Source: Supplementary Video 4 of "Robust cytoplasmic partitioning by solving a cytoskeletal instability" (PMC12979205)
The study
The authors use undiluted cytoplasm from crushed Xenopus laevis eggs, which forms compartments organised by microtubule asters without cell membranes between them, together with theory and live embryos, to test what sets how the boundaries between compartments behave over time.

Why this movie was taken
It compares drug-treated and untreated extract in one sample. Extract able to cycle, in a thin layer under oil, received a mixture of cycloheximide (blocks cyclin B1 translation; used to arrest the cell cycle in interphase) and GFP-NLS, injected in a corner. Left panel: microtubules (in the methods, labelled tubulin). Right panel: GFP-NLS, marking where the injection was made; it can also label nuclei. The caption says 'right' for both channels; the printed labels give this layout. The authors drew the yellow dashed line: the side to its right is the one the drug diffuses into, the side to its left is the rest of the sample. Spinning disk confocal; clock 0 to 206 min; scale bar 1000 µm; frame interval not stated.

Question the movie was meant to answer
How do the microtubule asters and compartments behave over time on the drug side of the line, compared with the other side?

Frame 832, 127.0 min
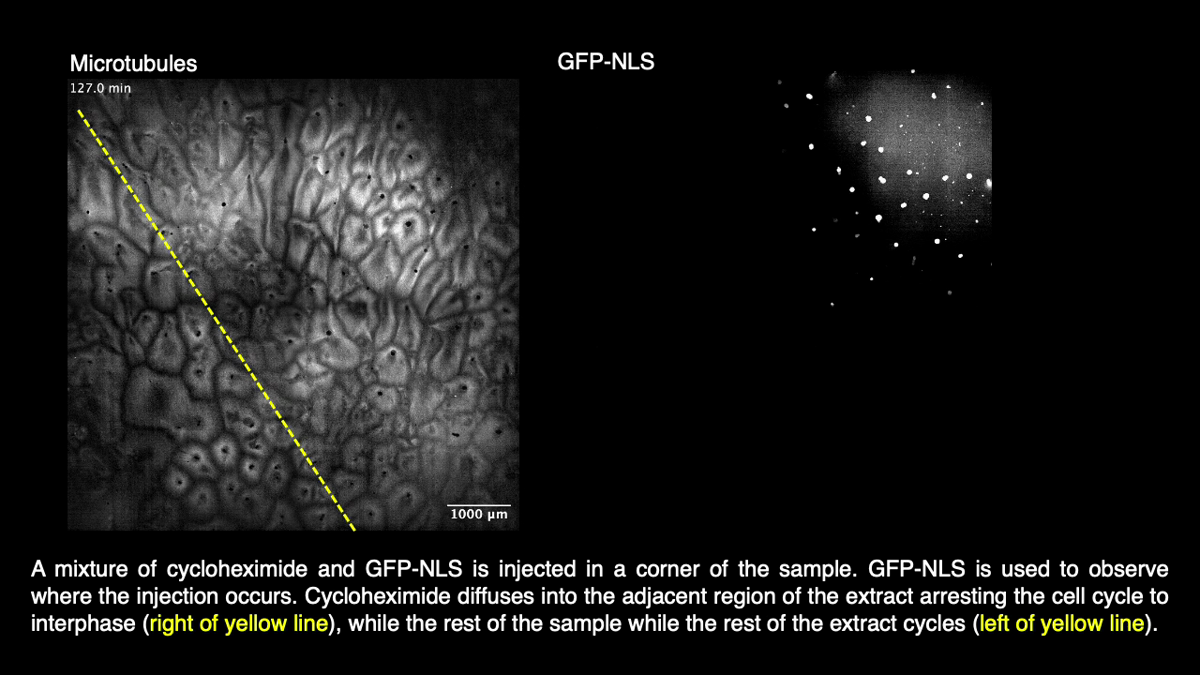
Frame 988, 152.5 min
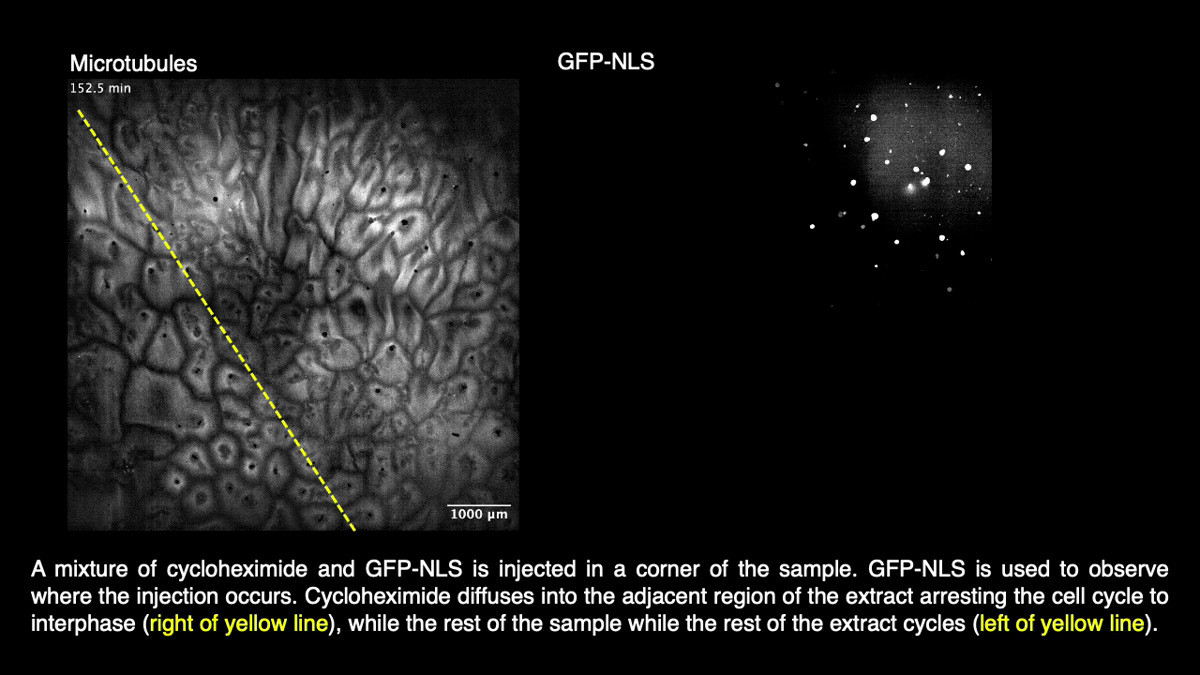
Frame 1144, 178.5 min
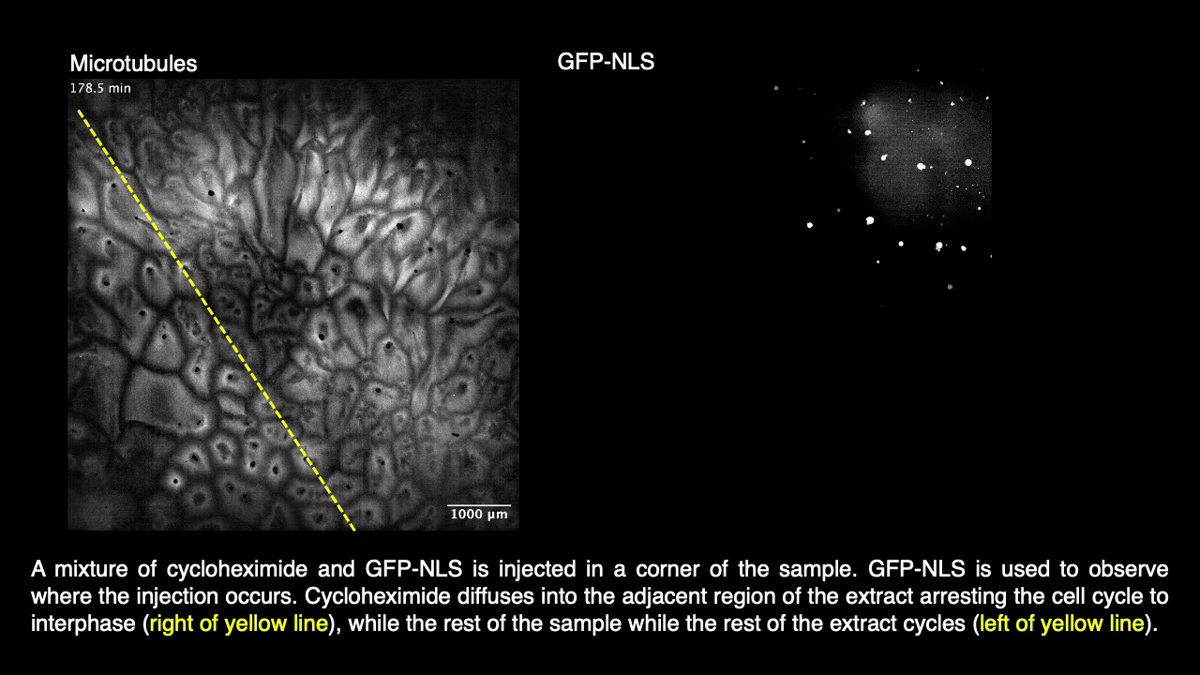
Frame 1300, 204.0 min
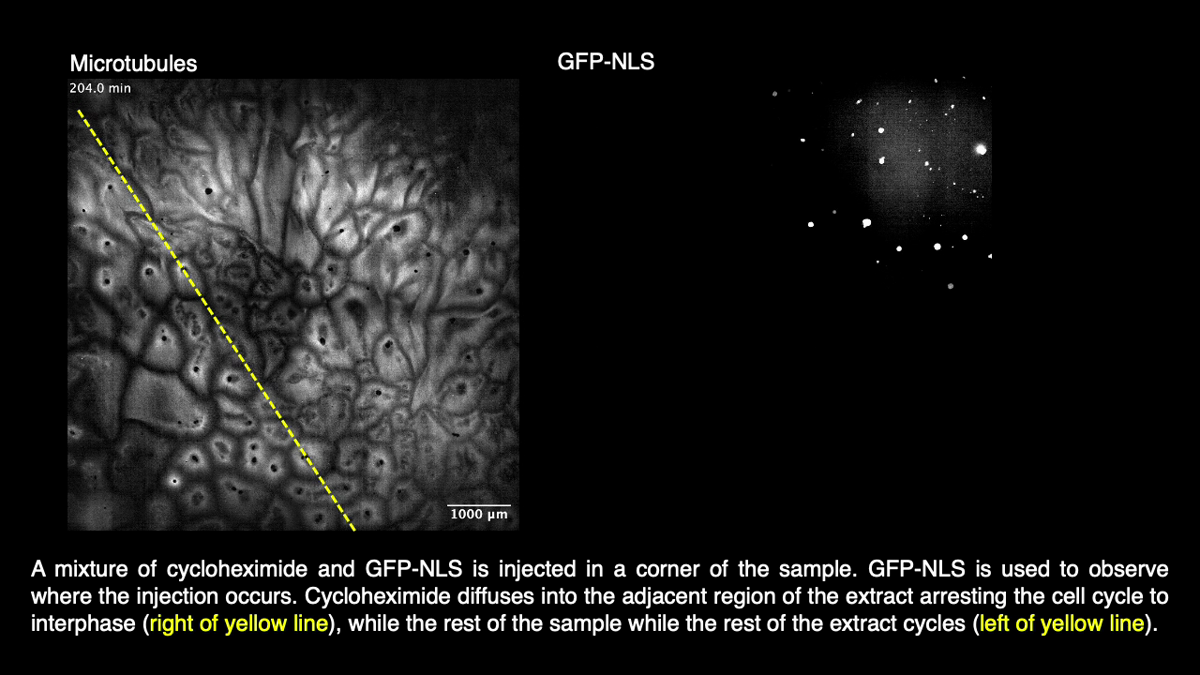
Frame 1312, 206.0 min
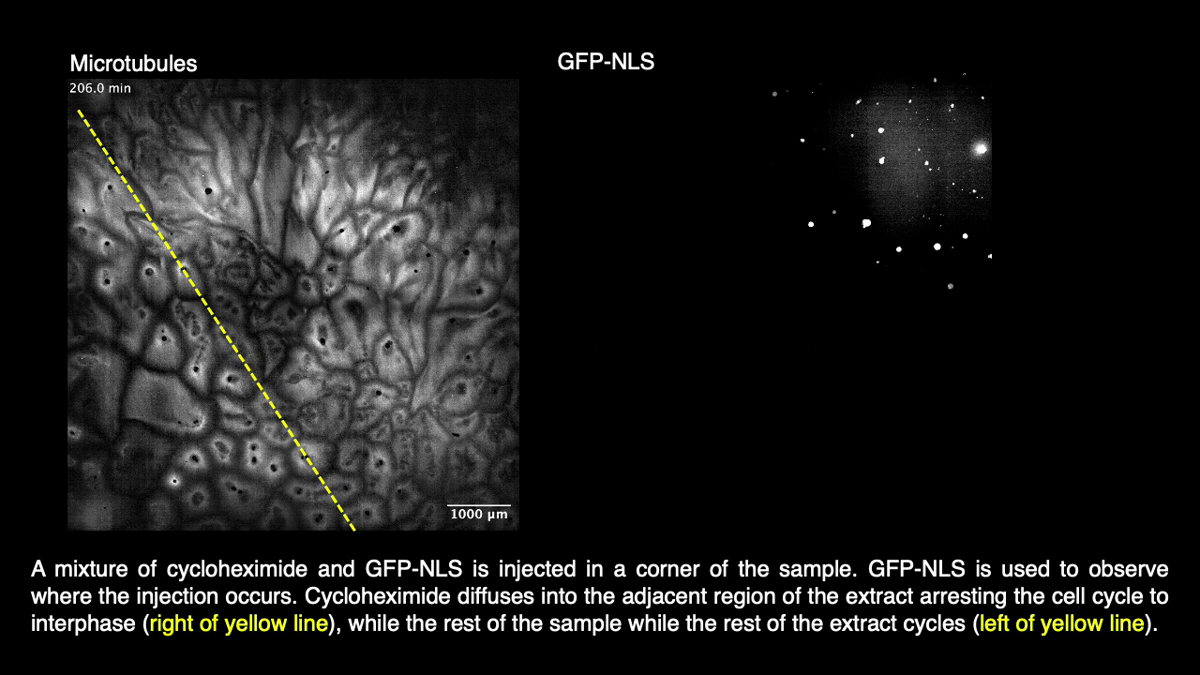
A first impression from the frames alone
One nucleus gains a GFP-NLS halo and then recovers instead of vanishing. Seen: this nucleus is compact at about 153 min, is brighter with a halo at 159 min (frame 1026), and is compact again by 165 min. A compact GFP-NLS nucleus stays in that place until 206 min. The earlier notes treat halos as terminal losses. Inference: the envelope may have ruptured briefly, resealed and resumed import, so failure in prolonged interphase would not always be irreversible. Alternatives are two touching nuclei of which only one ruptured (as at 118.5 min), or a brief focus change, although neighbouring nuclei do not blur at the same time.

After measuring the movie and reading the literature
One nuclear spot leaked briefly and stayed
In frog-egg extract held out of mitosis by a drug, one of 14 nuclear spots seen leaking their glowing marker did so evenly around itself and was still there 45 minutes later, but one frame-saturated event cannot show whether a single nucleus leaked and resealed or an unseen nucleus above or below it burst.

What could not be tested comes first: the spot is saturated, so emptying and refilling cannot be read; there is no depth stack or membrane marker; and at 15.6 µm per pixel one spot may hold several nuclei.

The event is real. In 1 of 14 tabulated halo events of this movie, a round, isolated GFP-NLS spot suddenly gained a halo and was still compact 45 min later. The onset falls in a single half-minute step, neighbours and tile sharpness do not change, and the halo fades over about 12 min. A fixed amount spreading by diffusion and clipped by the display fits it.

Surviving spots are not rare: 5 of the 13 other events also left one. At least three of those were visible doublets in which one lobe burst and its neighbour stayed. I first read the target the same way. The deciding test was where the halo is centred. In all five other spot-leaving events the halo centre lies 3.2-6.0 px from the remaining spot, on the side of the lost nucleus. In the target it lies 0.4 px away in 11 of 11 frames. A partner beside it in the plane is therefore unlikely. Two remaining accounts are nearly equal: the spot itself leaked a pulse and kept the rest, or a partner exactly above or below it burst.

The microtubule channel keeps the second account alive. Nuclei normally appear as dark holes. At the spot centre the hole weakens in 13 of 13 other events; here a hole appears, where just before there was a slightly bright dot, and it persists while the spot ends larger. Something swelled or moved in depth. That is seen; why is not known. The hole also means that whatever remained excluded tubulin from the first leaking frame, which argues against a wide opening of that object.

The first reader's interpretation is partly supported. A leak that stops and a compact remainder are seen. Resealing is inferred. Resumed import is not shown: dilution explains the fading halo, and the area stays flat, although some other spots also stay flat.

The paper does not mention nuclear leakage in the text, figures and supplements checked. Transient rupture with resealing is well established in cells. What would be new is only the setting, arrested egg extract, and one event cannot establish it. Unsaturated NLS imaging with a depth stack and a membrane marker would decide.

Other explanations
(1) A second nucleus stacked in depth burst and its partner stayed: about 40%. For: 5 of 13 other events left a spot, of which 3 were clear doublets losing one lobe (tracks 24, 26, 31); nuclei cluster in Video 5; a new hole and a larger final spot suggest movement in depth; the layer is thick. Against: the halo is concentric, so the partner must lie within about 0.4 px (6 µm) in the plane, and none is seen.
(2) A partner beside it in the plane burst: under 5%. Against: concentric halo in 11 of 11 frames while the same fit finds the offset in 5 of 5 spot-leaving events.
(3) Full rupture, resealing and then refilling by import (first reader's strong form): about 8%. Nothing needs recapture, as dilution explains the fading halo; cannot be excluded with a saturated core.
(4) Focus change, splice or display alone: under 3%.
(5) Bubble or debris: about 2%; it is GFP-positive and dark in MT like other nuclei.

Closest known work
Nearest opened: PMC13618999 (passages), a review stating that interphase envelope ruptures are often transient and that nuclei regain compartmentalisation by BANF1-ESCRT-III resealing. Same: transient loss of nuclear compartmentalisation in interphase. Differs: cells and tissues in the passages read; left as new is only the setting, egg extract arrested in interphase.
PMC13761373 (passages): NLS-GFP time-lapse in mouse fibroblasts, several ruptures in one nuclear bleb. Same: one nucleus leaks NLS-GFP and survives to rupture again. Differs: cells, blebs.
PMC9377710 (passages): Xenopus extract nuclei, bilobed with F-actin, lamin A absent from eggs; no rupture passage found in extract.
PMC11237086 (passages): trigger waves in extract; no leak passage.
PMC8657813, PMC6465242 (abstracts only): ESCRT and transient rupture, or failed repair in micronuclei.
No report of transient leakage in egg-extract nuclei was found in five searches.

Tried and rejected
My first draft preferred a hidden partner at 60%. The added test (halo centre) went against a partner in the plane, and I withdrew two supports: the target is not more elongated at f1012 (axis ratio 1.18, against 1.22-1.28 just before), and eccentricity is not specific to doublets (terminal events 40 and 18 have 0.66 and 0.73; survivors 38 and 29 have 0.58 and 0.65). Focus, splice, shared brightness: rejected. Refill from integrated signal: unusable, saturated. Unclipped Gaussian fit of the target: rejected as a black-level effect. Video 5 scan: run, not validated. The MT hole fading in other events is measured at the spot centre, which shifts when a doublet loses a lobe, so part of that contrast change is geometric; in track 26 the surviving lobe keeps its own hole.

